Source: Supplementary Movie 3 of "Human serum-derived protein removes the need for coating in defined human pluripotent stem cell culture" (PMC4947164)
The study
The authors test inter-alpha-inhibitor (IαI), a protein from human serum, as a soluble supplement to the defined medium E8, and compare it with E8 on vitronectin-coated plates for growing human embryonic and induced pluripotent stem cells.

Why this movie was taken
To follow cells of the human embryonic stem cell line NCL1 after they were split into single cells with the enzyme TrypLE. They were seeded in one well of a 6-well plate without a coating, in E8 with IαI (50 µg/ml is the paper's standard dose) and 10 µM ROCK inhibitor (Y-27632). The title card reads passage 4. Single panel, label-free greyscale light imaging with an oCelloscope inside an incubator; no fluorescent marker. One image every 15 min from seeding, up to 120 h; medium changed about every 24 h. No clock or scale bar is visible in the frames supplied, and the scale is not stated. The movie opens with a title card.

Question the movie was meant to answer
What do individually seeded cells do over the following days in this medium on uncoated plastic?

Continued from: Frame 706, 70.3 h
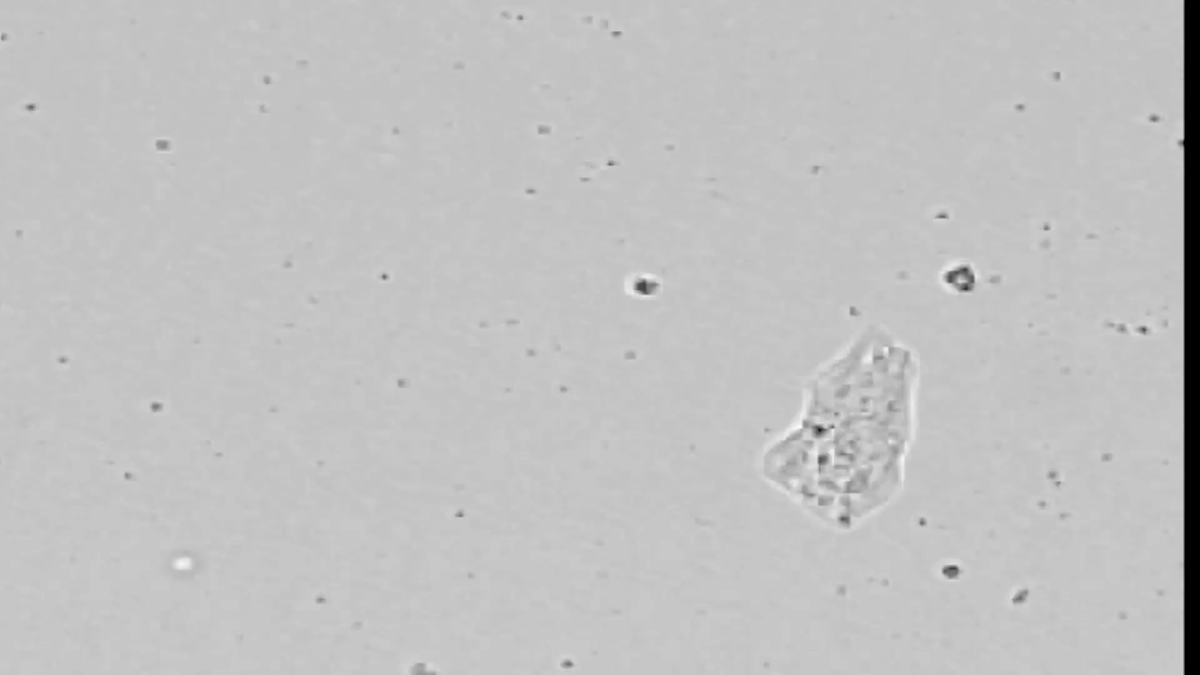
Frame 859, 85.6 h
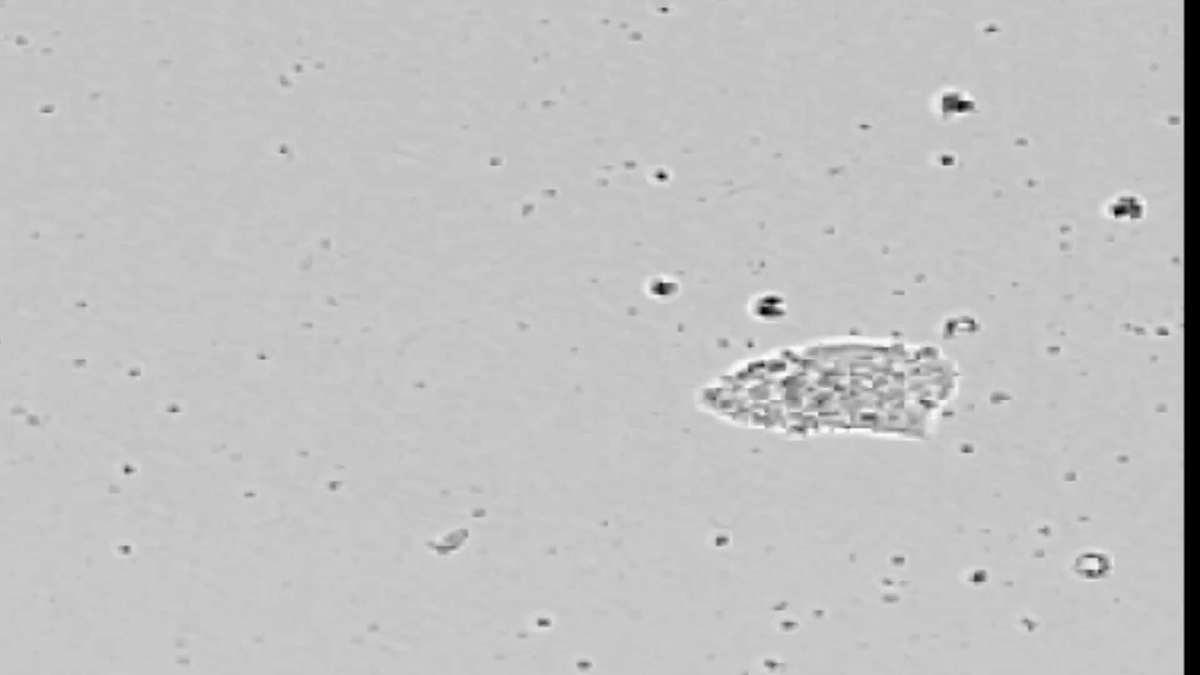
The colony goes through a further cycle of rounding and re-spreading, this time turning its long axis and moving. A sharp line from the apex, present from 70.9 h for at least 3 h, is probably a boundary opening between neighbouring cells. By 75.4 h the apex and side lobe have drawn in; at 76.6 h the sheet is a cluster of thick lobes; by 76.9–77.5 h the old base has let go and the mass lies further toward its former apex, edged with small round bodies. Some of these lie outside the edge and look like blebs or shed dying cells.

By 80.5 h the colony extends a narrow process in a new direction. The process thickens, and the body lengthens behind it into a blunt sheet with a thin corner at the other end, as if Rac-driven protrusion and new integrin contacts reset its polarity.

Several corpses elsewhere stay put, so a medium change is an unlikely trigger. Rounding at roughly 33, 49, 63 and 77 h follows the clone's division rhythm, and the first two rounds visibly produced new cells. This one is therefore probably a further near-synchronous division, though single cytokineses are not resolved. The footprint is about the same at 85.6 h as at 70.0 h, so any new cells are packed more tightly or offset by death.

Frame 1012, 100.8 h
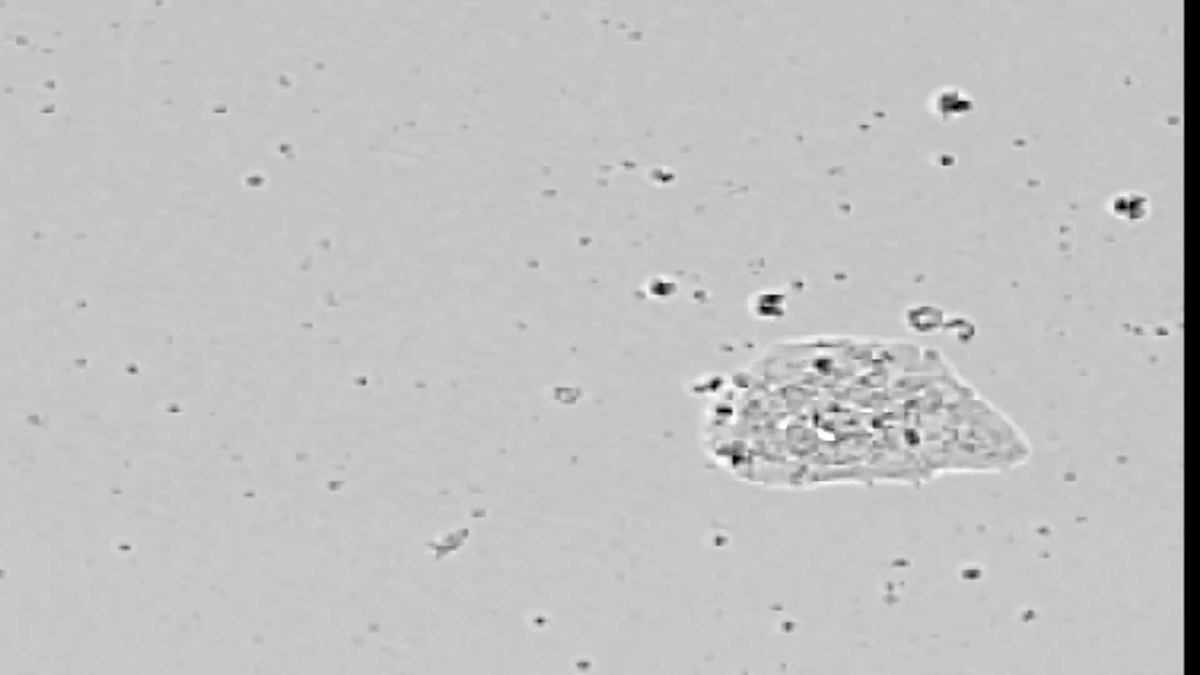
The colony rounds off for a fourth time as a sheet, now mildly, and then spreads until it is clearly larger. Its corner rounds off after 88.2 h, and by 93.2 h it is a smooth oval with one small tip, as expected when cortical tension and cadherin junctions hold the cells together; its footprint falls by less than a tenth. By 95.8 h it sends thin, branched processes from the opposite end, and by 98.4 h it is a wide sheet with inward-curving edges between pointed corners. This fits actomyosin tension strung between integrin-anchored points. By 100.8 h these edges have mostly filled out, leaving one broad, thin apex.

The footprint is about 1.8 times that at 85.6 h, so growth probably adds to flattening. The roughly 15 h rhythm set by the first divisions continues, and a shallow rounding would suit cells drifting out of mitotic synchrony, but no division can be resolved in this crowded sheet.

Dark bodies appear abruptly along the trailing end at 94.3–94.6 h, with no clump seen approaching, and later lie over the sheet. They are probably dying cells extruded by the colony. Several nearby corpses never move, so I see no clear medium change.

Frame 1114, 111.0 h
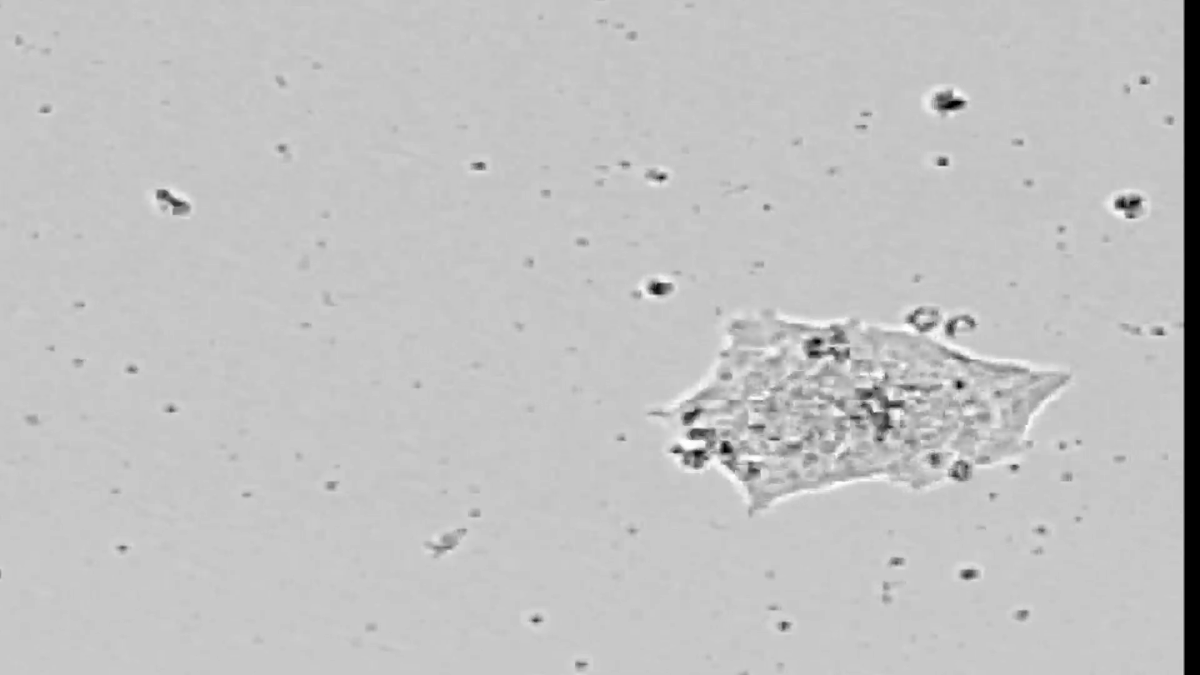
The colony goes through another mild contraction and re-spreads on several fronts at once, ending about a third larger than at 100.8 h. It keeps its long apex to 105.9 h and loses it within about 20 min. At 106.5–106.8 h that end bulges with thick, rounded lobes the size of single cells, probably cells rounding for mitosis or losing their hold, while the footprint falls by roughly a tenth to a fifth. By 107.6 h it is a compact polygon. By 109.3 h it has extended a long point from a corner beside the old apex, and by 111.0 h it pulls inward-curved edges between sharp tips all round. This again suggests actomyosin tension between integrin anchors, now without one dominant front.

Rounds remain about 14–16 h apart, counting from the founder's division near 33 h, which suits a cell-cycle link, but no cytokinesis is resolved here. The larger footprint probably combines growth with thinning.

Dark bodies appear at the lobed end from 107.1 h and gather along the opposite end and over the centre by 111.0 h, probably mostly extruded dying cells. The cluster near the upper edge may partly be a corpse that lay just outside and that the advancing sheet reached. Several corpses farther away stay put, so a medium change is an unlikely trigger.

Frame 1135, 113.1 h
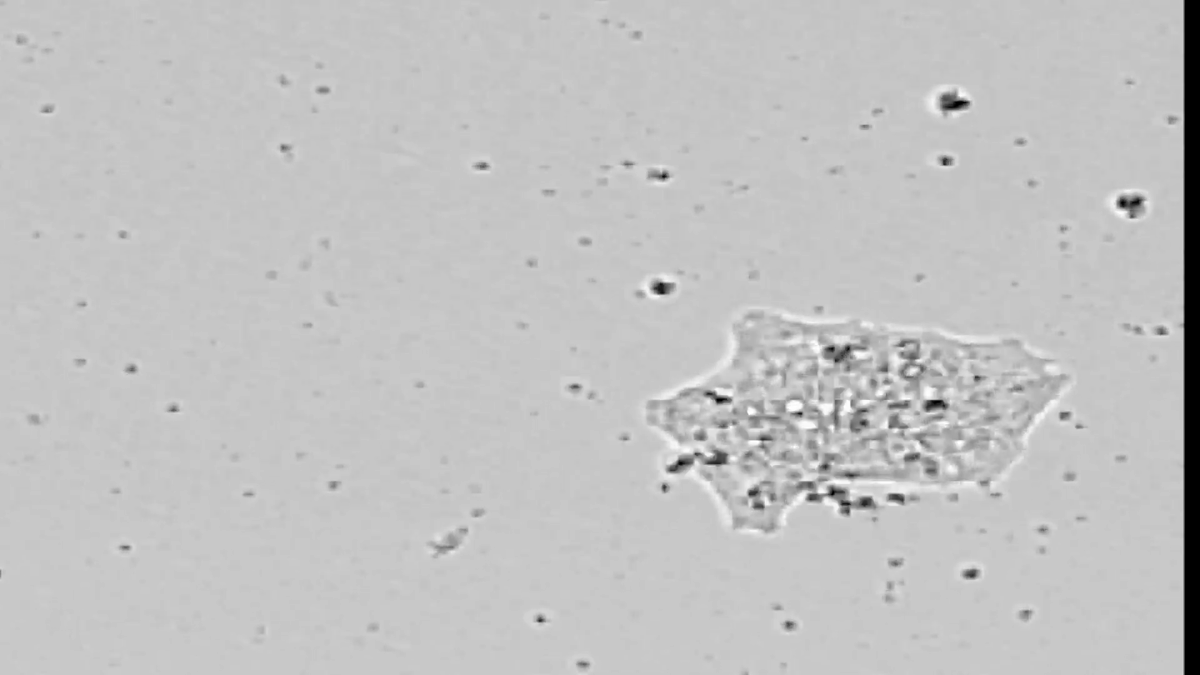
The colony is consolidating its spread: living sheet fills the spaces between its anchored corners instead of contracting again. The inward-curved upper edge straightens, both end tips become blunter, and the lower spike widens into a broad foot by 112.4–113.1 h. This suggests Rac/Arp2/3-driven protrusion outgrowing the actomyosin tension between integrin anchors. The footprint grows by about 15%, too fast and too little to demonstrate new cells.

Two round, ring-like bodies beside the upper edge come to lie within the outline in turn, the first by 111.3 h and the second by 112.4 h. They had rested just outside the colony for more than 12 and 25 h, far longer than a mitotic cell stays round, so they are probably dead cells or debris that the advancing edge has reached. No division is resolved.

Cell death probably continues alongside spreading. A dark group at the lower margin at 112.7 h becomes a string of fragments just outside it by 113.1 h, as if an apoptotic cell had been shed or surface debris had slid off. One distant corpse drifts away while others stay, so this does not look like a medium change.

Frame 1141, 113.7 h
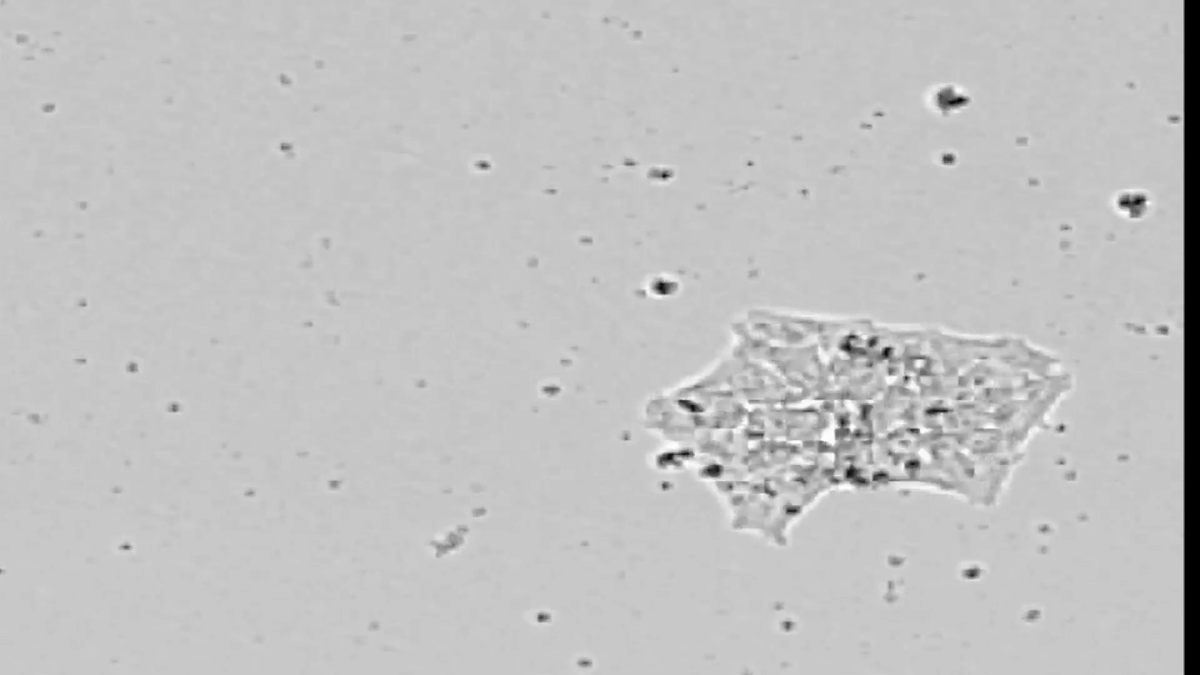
The colony stays spread on the plastic while its free lower margin is reshaped, with protrusion at the corners and tension between them. The lower-right corner pushes out as a narrow spike by 113.3 h and widens into a firm point by 113.6 h. The blunt foot opposite sharpens at its inner tip, and the edge between them bows inward. This fits Rac/Arp2/3-driven growth and new integrin contacts at the corners, with actomyosin holding the span between. The upper edge and end tips barely move, so no new contraction has begun.

The string of fragments just outside the lower margin moves onto the sheet, although that part of the edge hardly advances. The fragments were therefore not simply shed, as I suggested; they probably remained tethered and were drawn inward, perhaps by rearward actin flow. The dark cluster near the upper edge loosens into several bodies, which could be a fragmenting cell or shifting debris. No division is resolved.

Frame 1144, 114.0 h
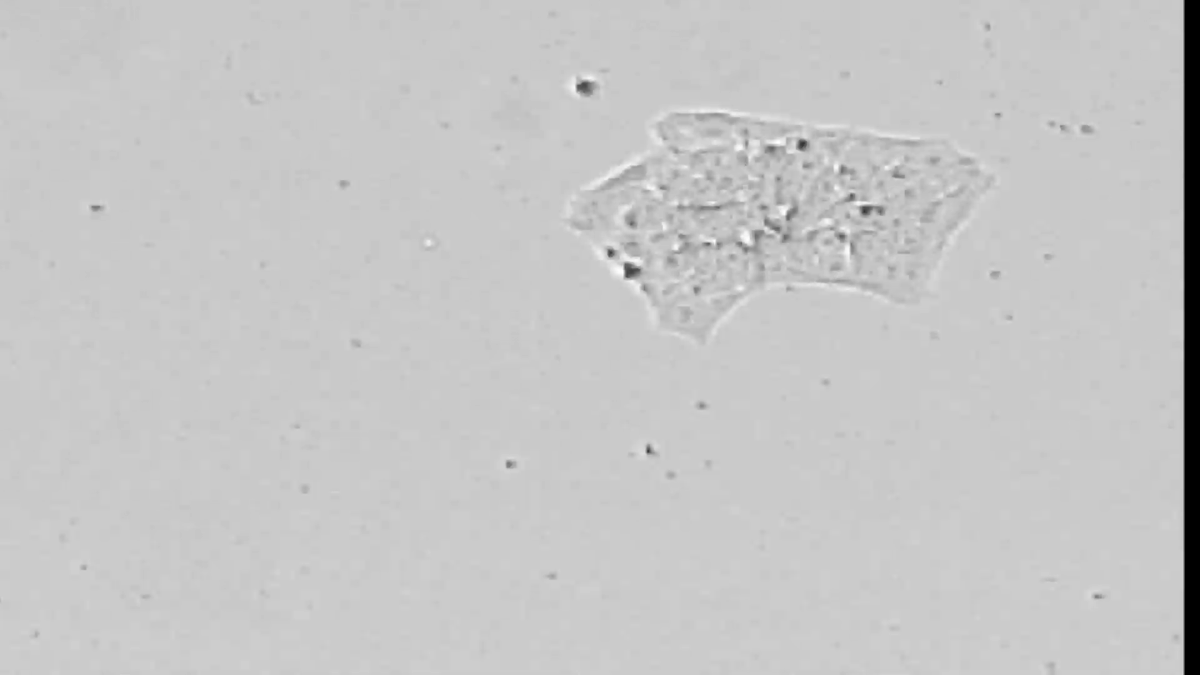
The colony stays firmly attached while loosely held dead material is removed, probably by a medium change. The whole field shifts at once, as if the plate had been handled, yet the colony's end tips, lower foot, corners and inward-curved edge keep their shape and their positions relative to persistent marks on the plastic. Its integrin contacts therefore resist this disturbance without rounding or retraction, as at 70.3 h, and the tension between its corners is undisturbed.

Most dark bodies over the sheet have gone, including the string at the lower margin and most of the upper cluster. They were probably loose corpses or extruded apoptotic cells rather than mitotic cells, and my idea that the lower string was tethered is weakened. A few bodies remain, so some are held more firmly; one round corpse just outside the colony also keeps its place. The cleared sheet looks continuous and thin, with no obvious hole where bodies left. Cell boundaries are still too faint to count, and no division is resolved.

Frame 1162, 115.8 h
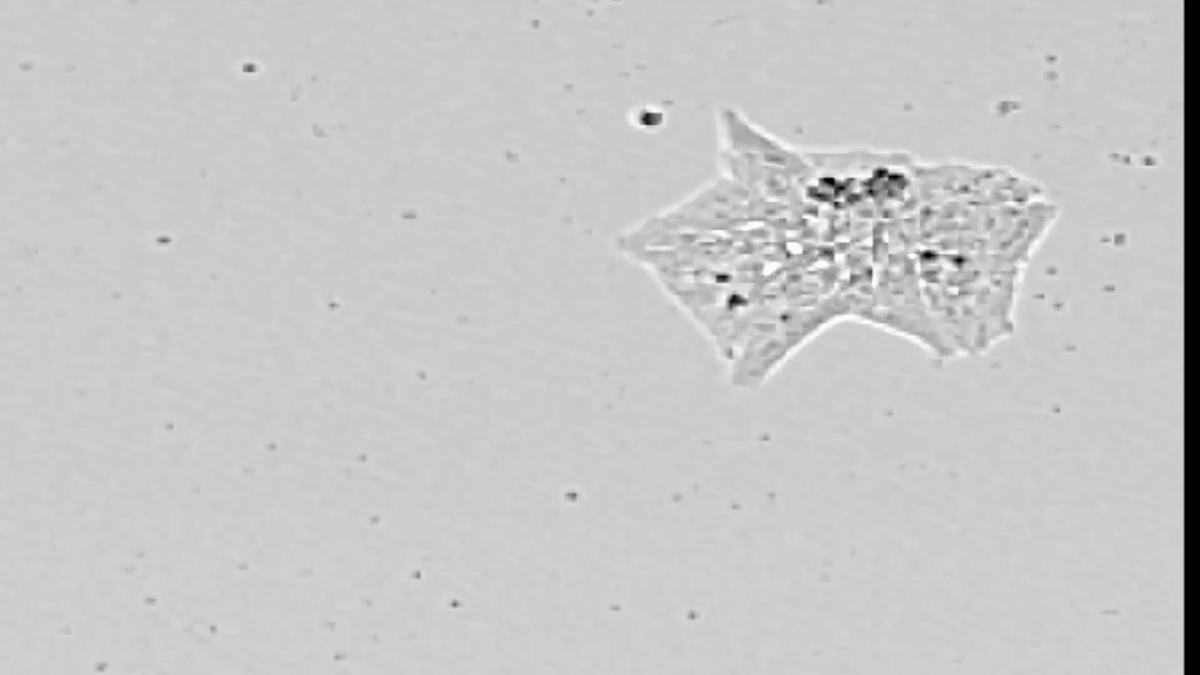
The colony keeps its grip on the bare plastic while its corners push outward, but part of the sheet probably dies. Measured against the fixed corpse and other marks, the upper corner grows from a blunt lobe into a long spike by 115.8 h. The lower foot sharpens and then blunts, and the opposite lower corner extends. The arched edge and far tip barely move, so this fits Rac/Arp2/3-driven protrusion at the corners, with actomyosin holding the spans between integrin anchors. The coarser texture since 114.3 h may be partly focus.

Near the upper edge, a granular patch appears at 115.5 h and becomes two dark, lobed clusters by 115.8 h. No comparable drifting clump is seen approaching, so one or two cells are probably blebbing and fragmenting by apoptosis, though settling debris cannot be excluded. The surrounding edge does not retract, so neighbours probably keep their contacts.

Bodies at the lower-left margin move slowly inward while that edge holds, which revives the idea of rearward actin flow carrying attached material. No division is resolved.

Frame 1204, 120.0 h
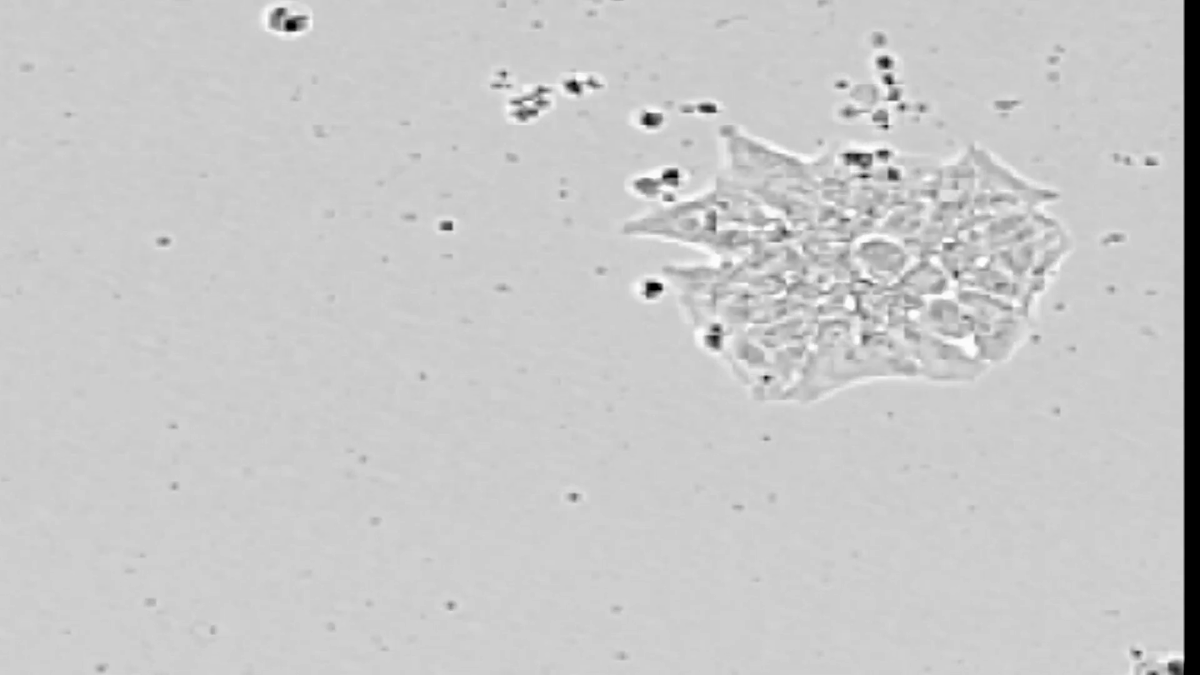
The colony keeps spreading on bare plastic and, at the planned end of filming, shows itself as a many-celled sheet. Its footprint grows by about a third in these last 4 h. Its deep lower arch flattens steadily and is nearly straight by 119.3 h, as if Rac/Arp2/3-driven protrusion overcame actomyosin tension between the anchored corners. A new upper corner sharpens from 118.6 h. The rim is less firmly joined near the left tip: a notch and gaps between cells open there at about 117.3 h and mostly close by 118.5 h, and a deeper cleft is present from 119.7 h, where neighbours probably pulled apart or the edge retracted locally.

Cell outlines are clearer at 120.0 h, though focus may contribute. A large oval cell near the centre could be rounding for mitosis, but no division is resolved. No whole-colony contraction has begun; the earlier rhythm would put one at about 121–122 h.

The dark upper clusters shift by 116.5 h and leave the sheet by 117.2 h, as fragments gather outside it. This fits shedding of apoptotic cells, but other clumps come and go, so some are drifting corpses. Here, most single cells died or were lost, while one survivor, seen to divide into two and then four cells, founded this colony.

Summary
Human embryonic stem cells survive separation only if they regain adhesion. Integrins must grip a surface and signal for survival, and cadherins then hold daughters together. Here the plastic was bare, IαI was dissolved in the medium and ROCK inhibition probably limited blebbing.

The cells began round and separate (labelled 6.3 h, but the first culture image, so probably near seeding; early labels run several hours late). A few gained traction and tapered or flattened, but most died or drifted away. At 23.9 h one cell had a broad lamella, and after 29.6 h it was the only visibly living cell. It rounded at 32.9 h and was two daughters by 33.8 h. The sisters rounded together near 49 h and re-spread as four cells by 50.6 h. The colony then rounded or drew in near 63, 77, 93 and 107 h, ever more mildly, re-spreading each time, probably by actin protrusion and renewed integrin contacts. Its footprint grew more than fourfold between 70.3 and 120.0 h, when many cell outlines were visible. Dark bodies kept collecting on and around it, probably dying cells mixed with drifting corpses. Molecular activities are inferred, as nothing was labelled.

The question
For this field, the movie answers well. An individually seeded cell can attach to uncoated plastic in E8 with IαI, spread, divide and grow into a cohesive colony. The 23.9 h frame shows the spread single cell, 32.9–33.8 h its division, 50.6 h four cells, 70.3 h a firmly attached colony that stays in place while loose debris is cleared, and 113.1 and 120.0 h its expansion. The colony's origin from one cell is therefore seen, although later divisions cannot be followed one by one. Most cells in this field were lost, and only one founded a colony.

One field cannot give a survival rate. The paper's Supplementary Movie 2 offers a comparison in another line: HUES1 single cells formed many spread colonies in E8 with IαI, while the filmed vitronectin field was almost emptied of living cells. Without E8 alone on bare plastic, neither movie shows that IαI itself caused attachment, and without markers they cannot show pluripotency.

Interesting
1. The clone rounded and re-spread every 14–16 h. The first two rounds were divisions, and the interval matches the median of about 15 h between divisions of human induced pluripotent cells (PMC10878516), so near-synchronous mitosis in a young clone is the likeliest cause. I am sure for the first two rounds and less so for the later ones, which could include actomyosin contraction. Imaging a histone reporter with a FUCCI cell-cycle reporter, or arresting the cycle, would settle this.

2. Early attachment did not ensure survival: the lower spindle died by 23.9 h, and the upper oval was lost later despite withstanding a medium change. Survival may need stronger integrin signalling or neighbours, or dissociation damage may act late. Similar losses, both before a first division and among daughters, limit colony formation of normal human embryonic stem cells elsewhere (PMC4110749). The deaths are fairly clear, the reason is not. Tracking many cells with adhesion and caspase reporters, across seeding densities and ROCK-inhibitor durations, would test this.

3. The late colony had long spikes, inward-curved edges and a cleft (120.0 h), rather than a smooth rim. HUES1 colonies in E8 with IαI show similar pointed, scalloped rims in Supplementary Movie 2, so this is not peculiar to one colony. It could mean strong local adhesions, loosened cadherin junctions or early differentiation at the margin. The shape is clear, its meaning speculative. Staining for paxillin, E-cadherin and OCT4, compared with vitronectin cultures, would help.

